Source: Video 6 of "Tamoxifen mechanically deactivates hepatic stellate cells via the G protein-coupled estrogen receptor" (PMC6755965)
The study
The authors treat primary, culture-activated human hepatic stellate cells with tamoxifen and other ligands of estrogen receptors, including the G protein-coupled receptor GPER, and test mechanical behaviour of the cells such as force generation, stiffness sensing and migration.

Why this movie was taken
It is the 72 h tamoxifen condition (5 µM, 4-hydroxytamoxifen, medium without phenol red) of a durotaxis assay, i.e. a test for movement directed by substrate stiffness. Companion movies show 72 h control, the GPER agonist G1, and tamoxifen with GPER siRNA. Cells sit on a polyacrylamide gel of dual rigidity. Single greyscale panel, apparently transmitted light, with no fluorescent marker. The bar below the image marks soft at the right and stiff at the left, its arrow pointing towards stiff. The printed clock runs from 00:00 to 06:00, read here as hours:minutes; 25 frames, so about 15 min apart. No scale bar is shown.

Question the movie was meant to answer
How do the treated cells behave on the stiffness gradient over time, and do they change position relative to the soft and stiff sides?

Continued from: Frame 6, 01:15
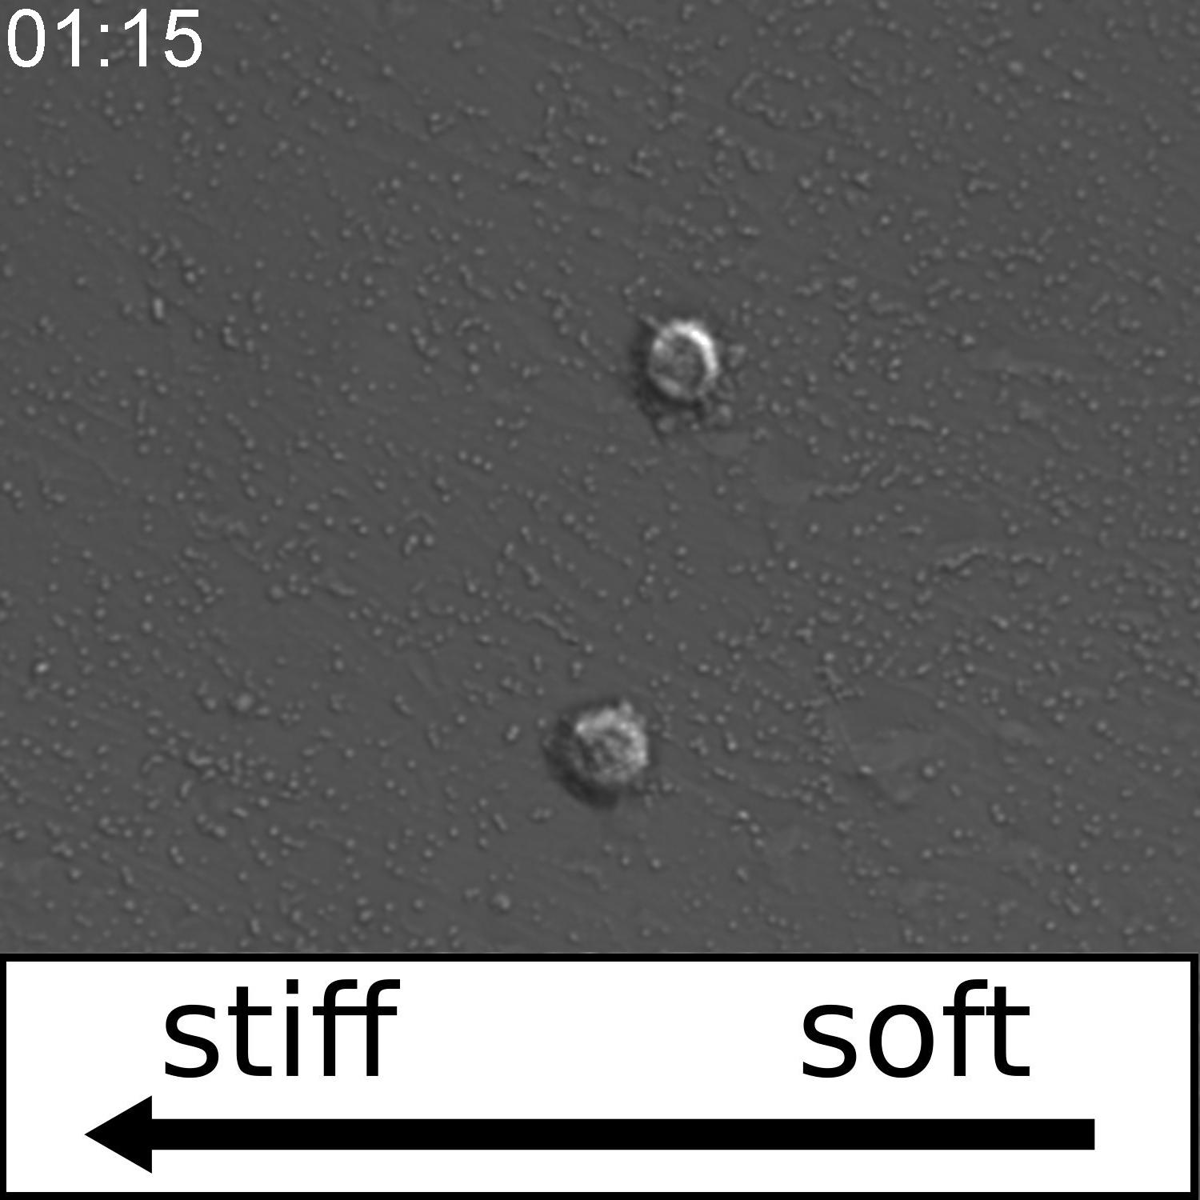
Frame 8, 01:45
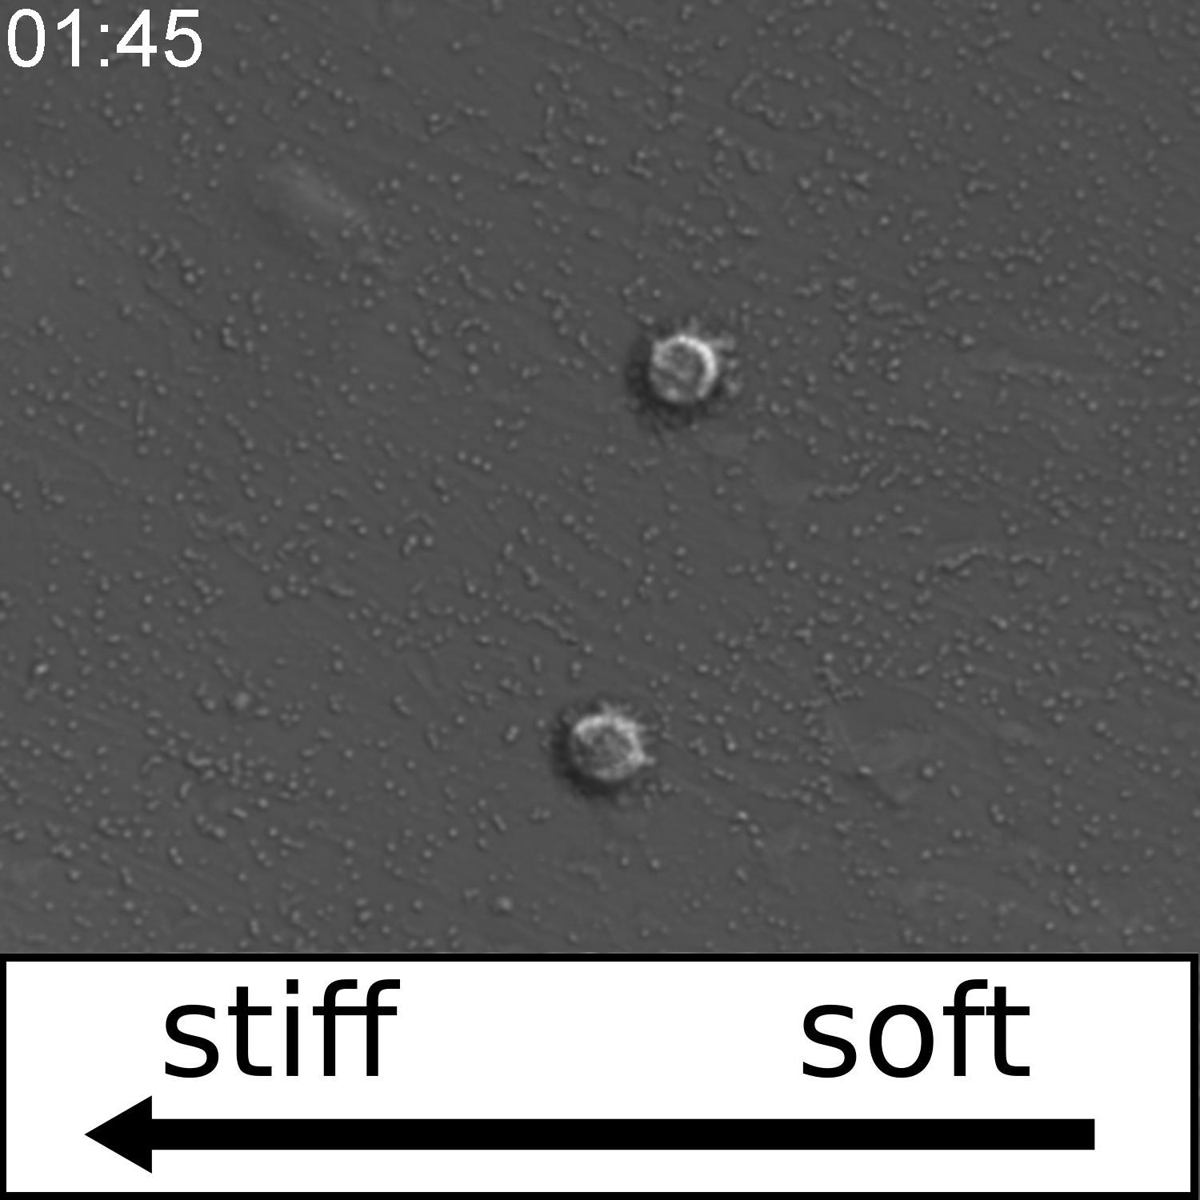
Both cells stay rounded up and restless at the surface, and neither travels. The lower cell now comes to resemble the upper one: its body becomes smoother and more compact while short spikes and knobs ring its upper and soft-facing edges. Cortical tension probably dominates over adhesion. The spikes could be retraction fibres still tethered to the gel, filopodia or small blebs; oblique shading hides much of the stiff-facing side, so their apparent bias toward soft should not be read as polarity.

The upper cell loses the knobs below it within the first 15 minutes, then shows new short projections on its upper and soft-facing edges. Because the knobs did not persist on the gel, retraction of blebs is more likely than fragments left behind, although pieces could have floated off. Its body also settles back, so the earlier upward shift was a fluctuation. Without firm, spread adhesions, neither cell seems equipped to compare stiffness across its width.

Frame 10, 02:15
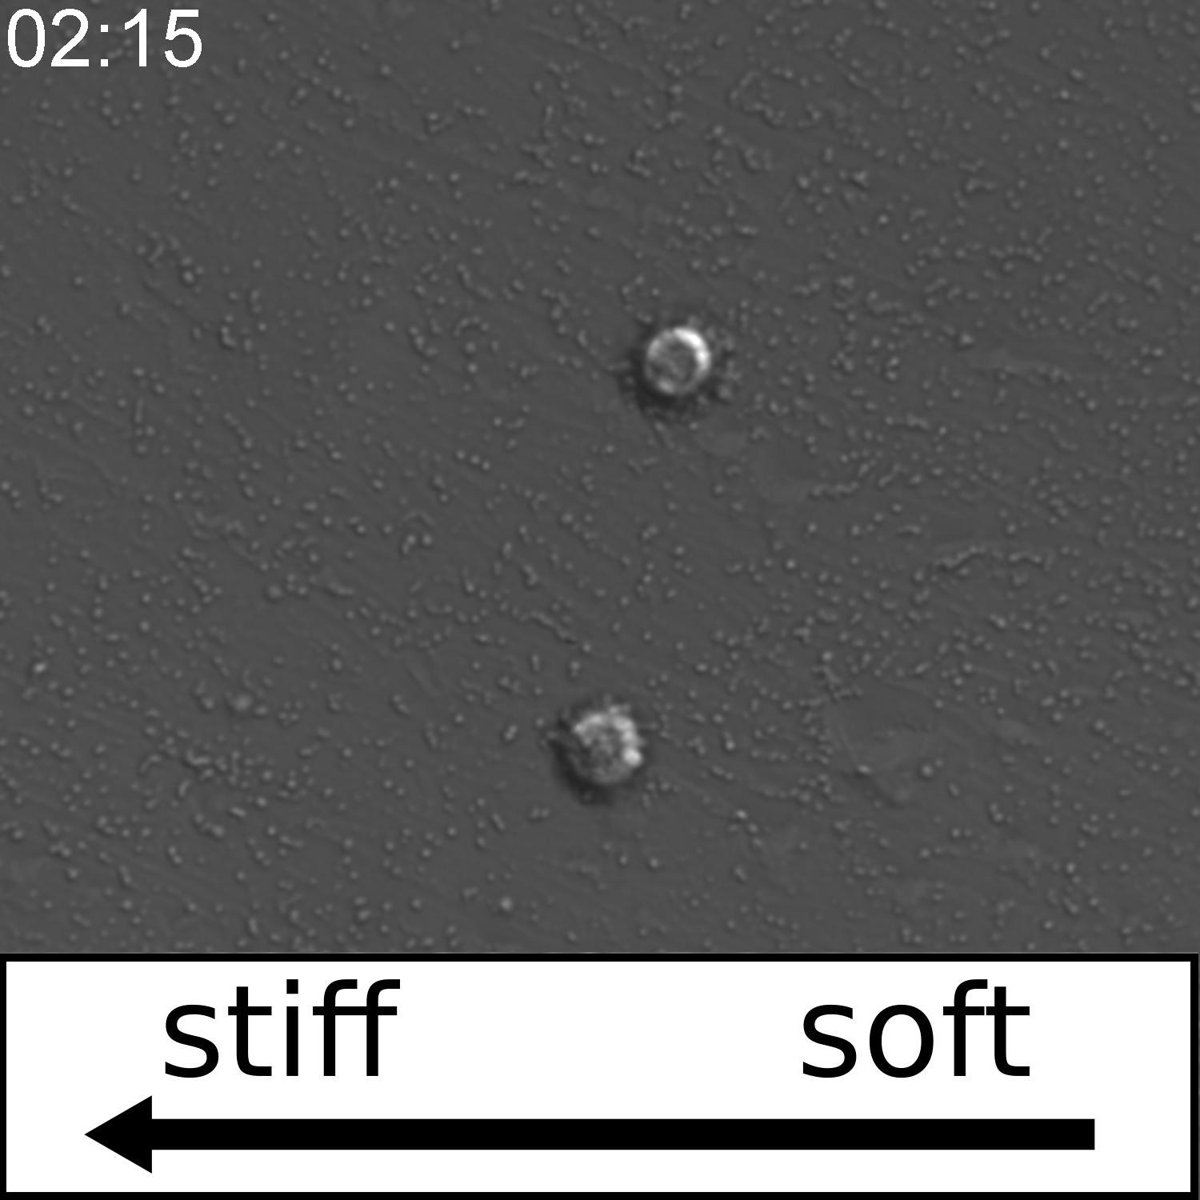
Both cells stay rounded and contractile, and neither moves along the gradient. The upper cell's body becomes smoother and slightly more compact, while small knobs and short spikes remain around its lower, soft-facing and stiff-facing sides, some now standing clear of the body. That pattern fits a cortex pulling inward and leaving retraction fibres or small adhesive remnants on the gel. Shed fragments would look similar, so the shedding I judged less likely last time is still possible. The body shifts by only about a tenth of its width, mostly across the gradient, which matches its earlier fluctuations.

The lower cell first draws in the spike on its soft-facing side, then becomes coarser, with a prominent knob on that side and a short projection toward stiff. Its cortex is probably still blebbing, although early apoptosis would also roughen the surface. Since projections on both sides fail to carry the body with them, there is still no sign of stiffness-guided traction.

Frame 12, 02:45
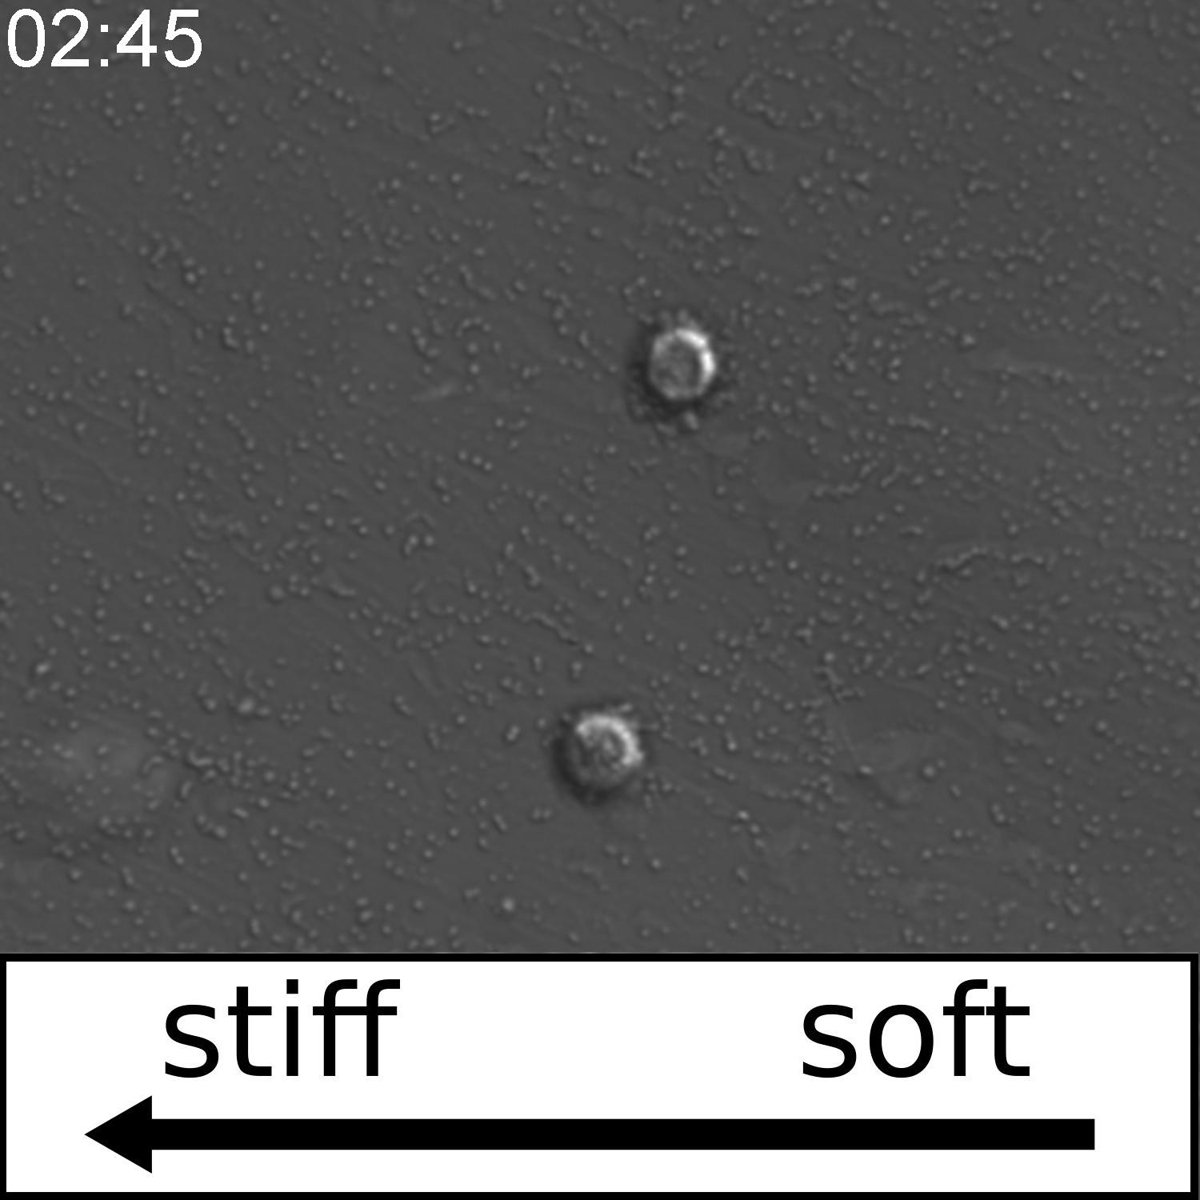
Both cells keep reworking their surfaces without moving along the gradient. The lower cell loses the prominent soft-facing knob by 02:30 and its stiffward projection by 02:45, leaving a smoother, rounder body with short spikes mainly along its upper edge. Probably actin and myosin reassembled under the blebbed membrane and pulled it back in. That weakens the early-apoptosis reading of its rough surface, although a dying cell can also quieten.

The upper cell becomes slightly elongated across the gradient, with new knobs above and below it, while those standing clear on its soft-facing side largely disappear. My suggestion of adhesive remnants left on the gel is therefore less likely there: retraction fits better, though loose fragments could have drifted off.

Each body shifts by less than about a tenth of its width, within earlier fluctuations. Cortical activity continues, but nothing here shows it being converted into traction, and this frame cannot say whether tamoxifen or simply poor attachment is the reason.

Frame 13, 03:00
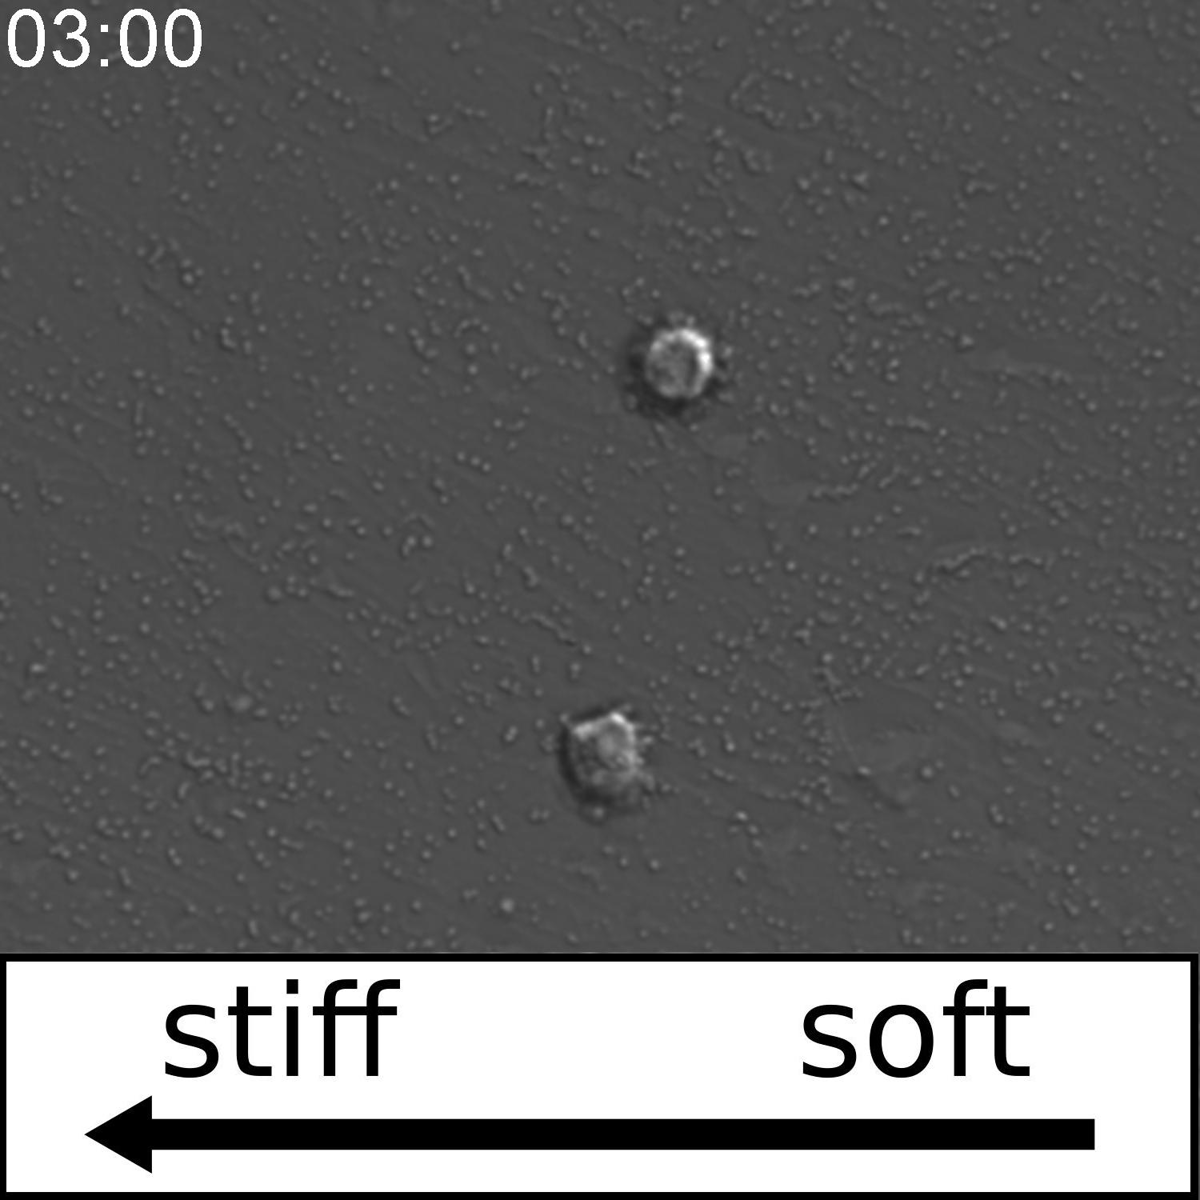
The lower cell re-engages the gel and flattens a little. Its smooth round body becomes angular again, with corners at its upper stiff-facing and upper soft-facing edges and a straighter margin between them, while its lower margin extends across the gradient and the bright rim of a tall cell fades. Corners joined by a taut edge suggest that cortical tension is again pulling between a few adhesive points, so the cell probably kept some working integrin contacts; a broad bleb could account for the lower bulge, but less easily for the corners. This recovery of shape further weakens the early-apoptosis reading for this cell. The spreading is not biased toward stiff, and fine spikes still line the soft-facing edge.

The upper cell rounds up again, losing the distinct knob beneath it, while short projections reappear on its soft-facing side. That fits continued bleb or filopodial turnover. Its body stays in place, so neither cell has yet taken a durotactic step.

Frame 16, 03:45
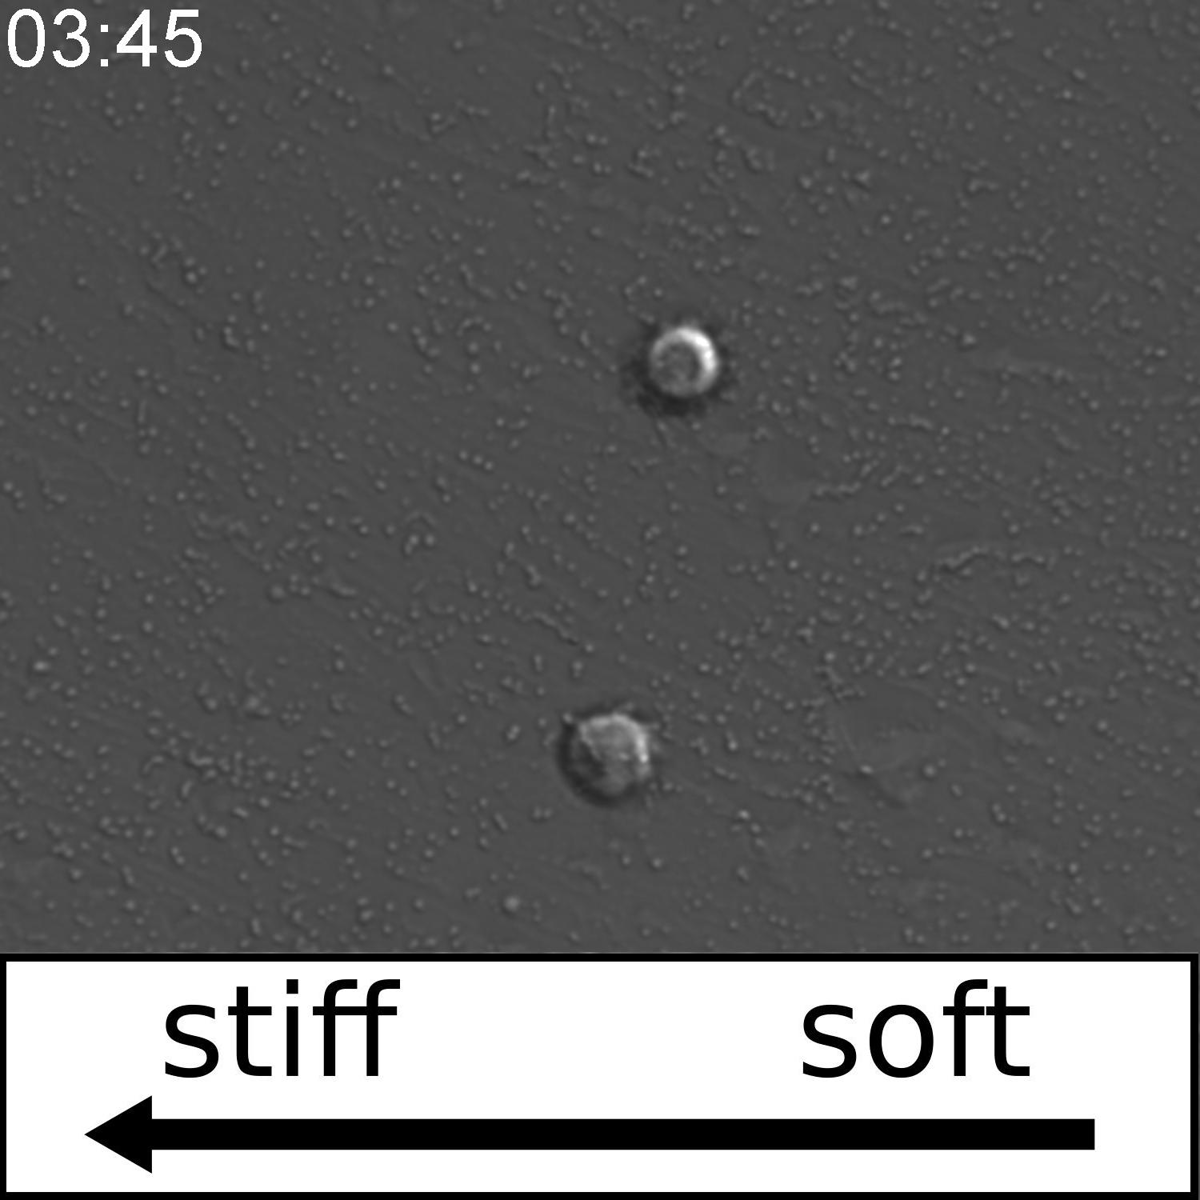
The lower cell holds a few anchor points and spreads briefly from them, but fails to keep the ground. Its lower bulge is largely gone by 03:15, while the corners at its upper stiff-facing and soft-facing edges last through 03:30 with a taut margin between them. At 03:30 it puts out thin, low flaps toward both stiff and soft, and its lower margin tapers across the gradient. The stiff-facing flap reaches less than a tenth of the cell's width beyond its old edge. By 03:45 all of these have gone, the lower outline is a smooth curve and only small points remain at the two corners. Probably actin-driven sheets, or flattened blebs, reached out and were pulled back because new integrin contacts did not mature. Because flaps formed on both sides and neither carried the body, the stiff side did not clearly win.

The upper cell becomes rounder and smoother, and its soft-facing projections thin out, suggesting that its cortex is quieter and evenly tensioned; declining viability remains possible. In most cultured human cells mitosis takes about an hour, so rounding for nearly four hours without a furrow argues against ordinary division, though not mitotic arrest. Neither body makes net progress toward stiff.

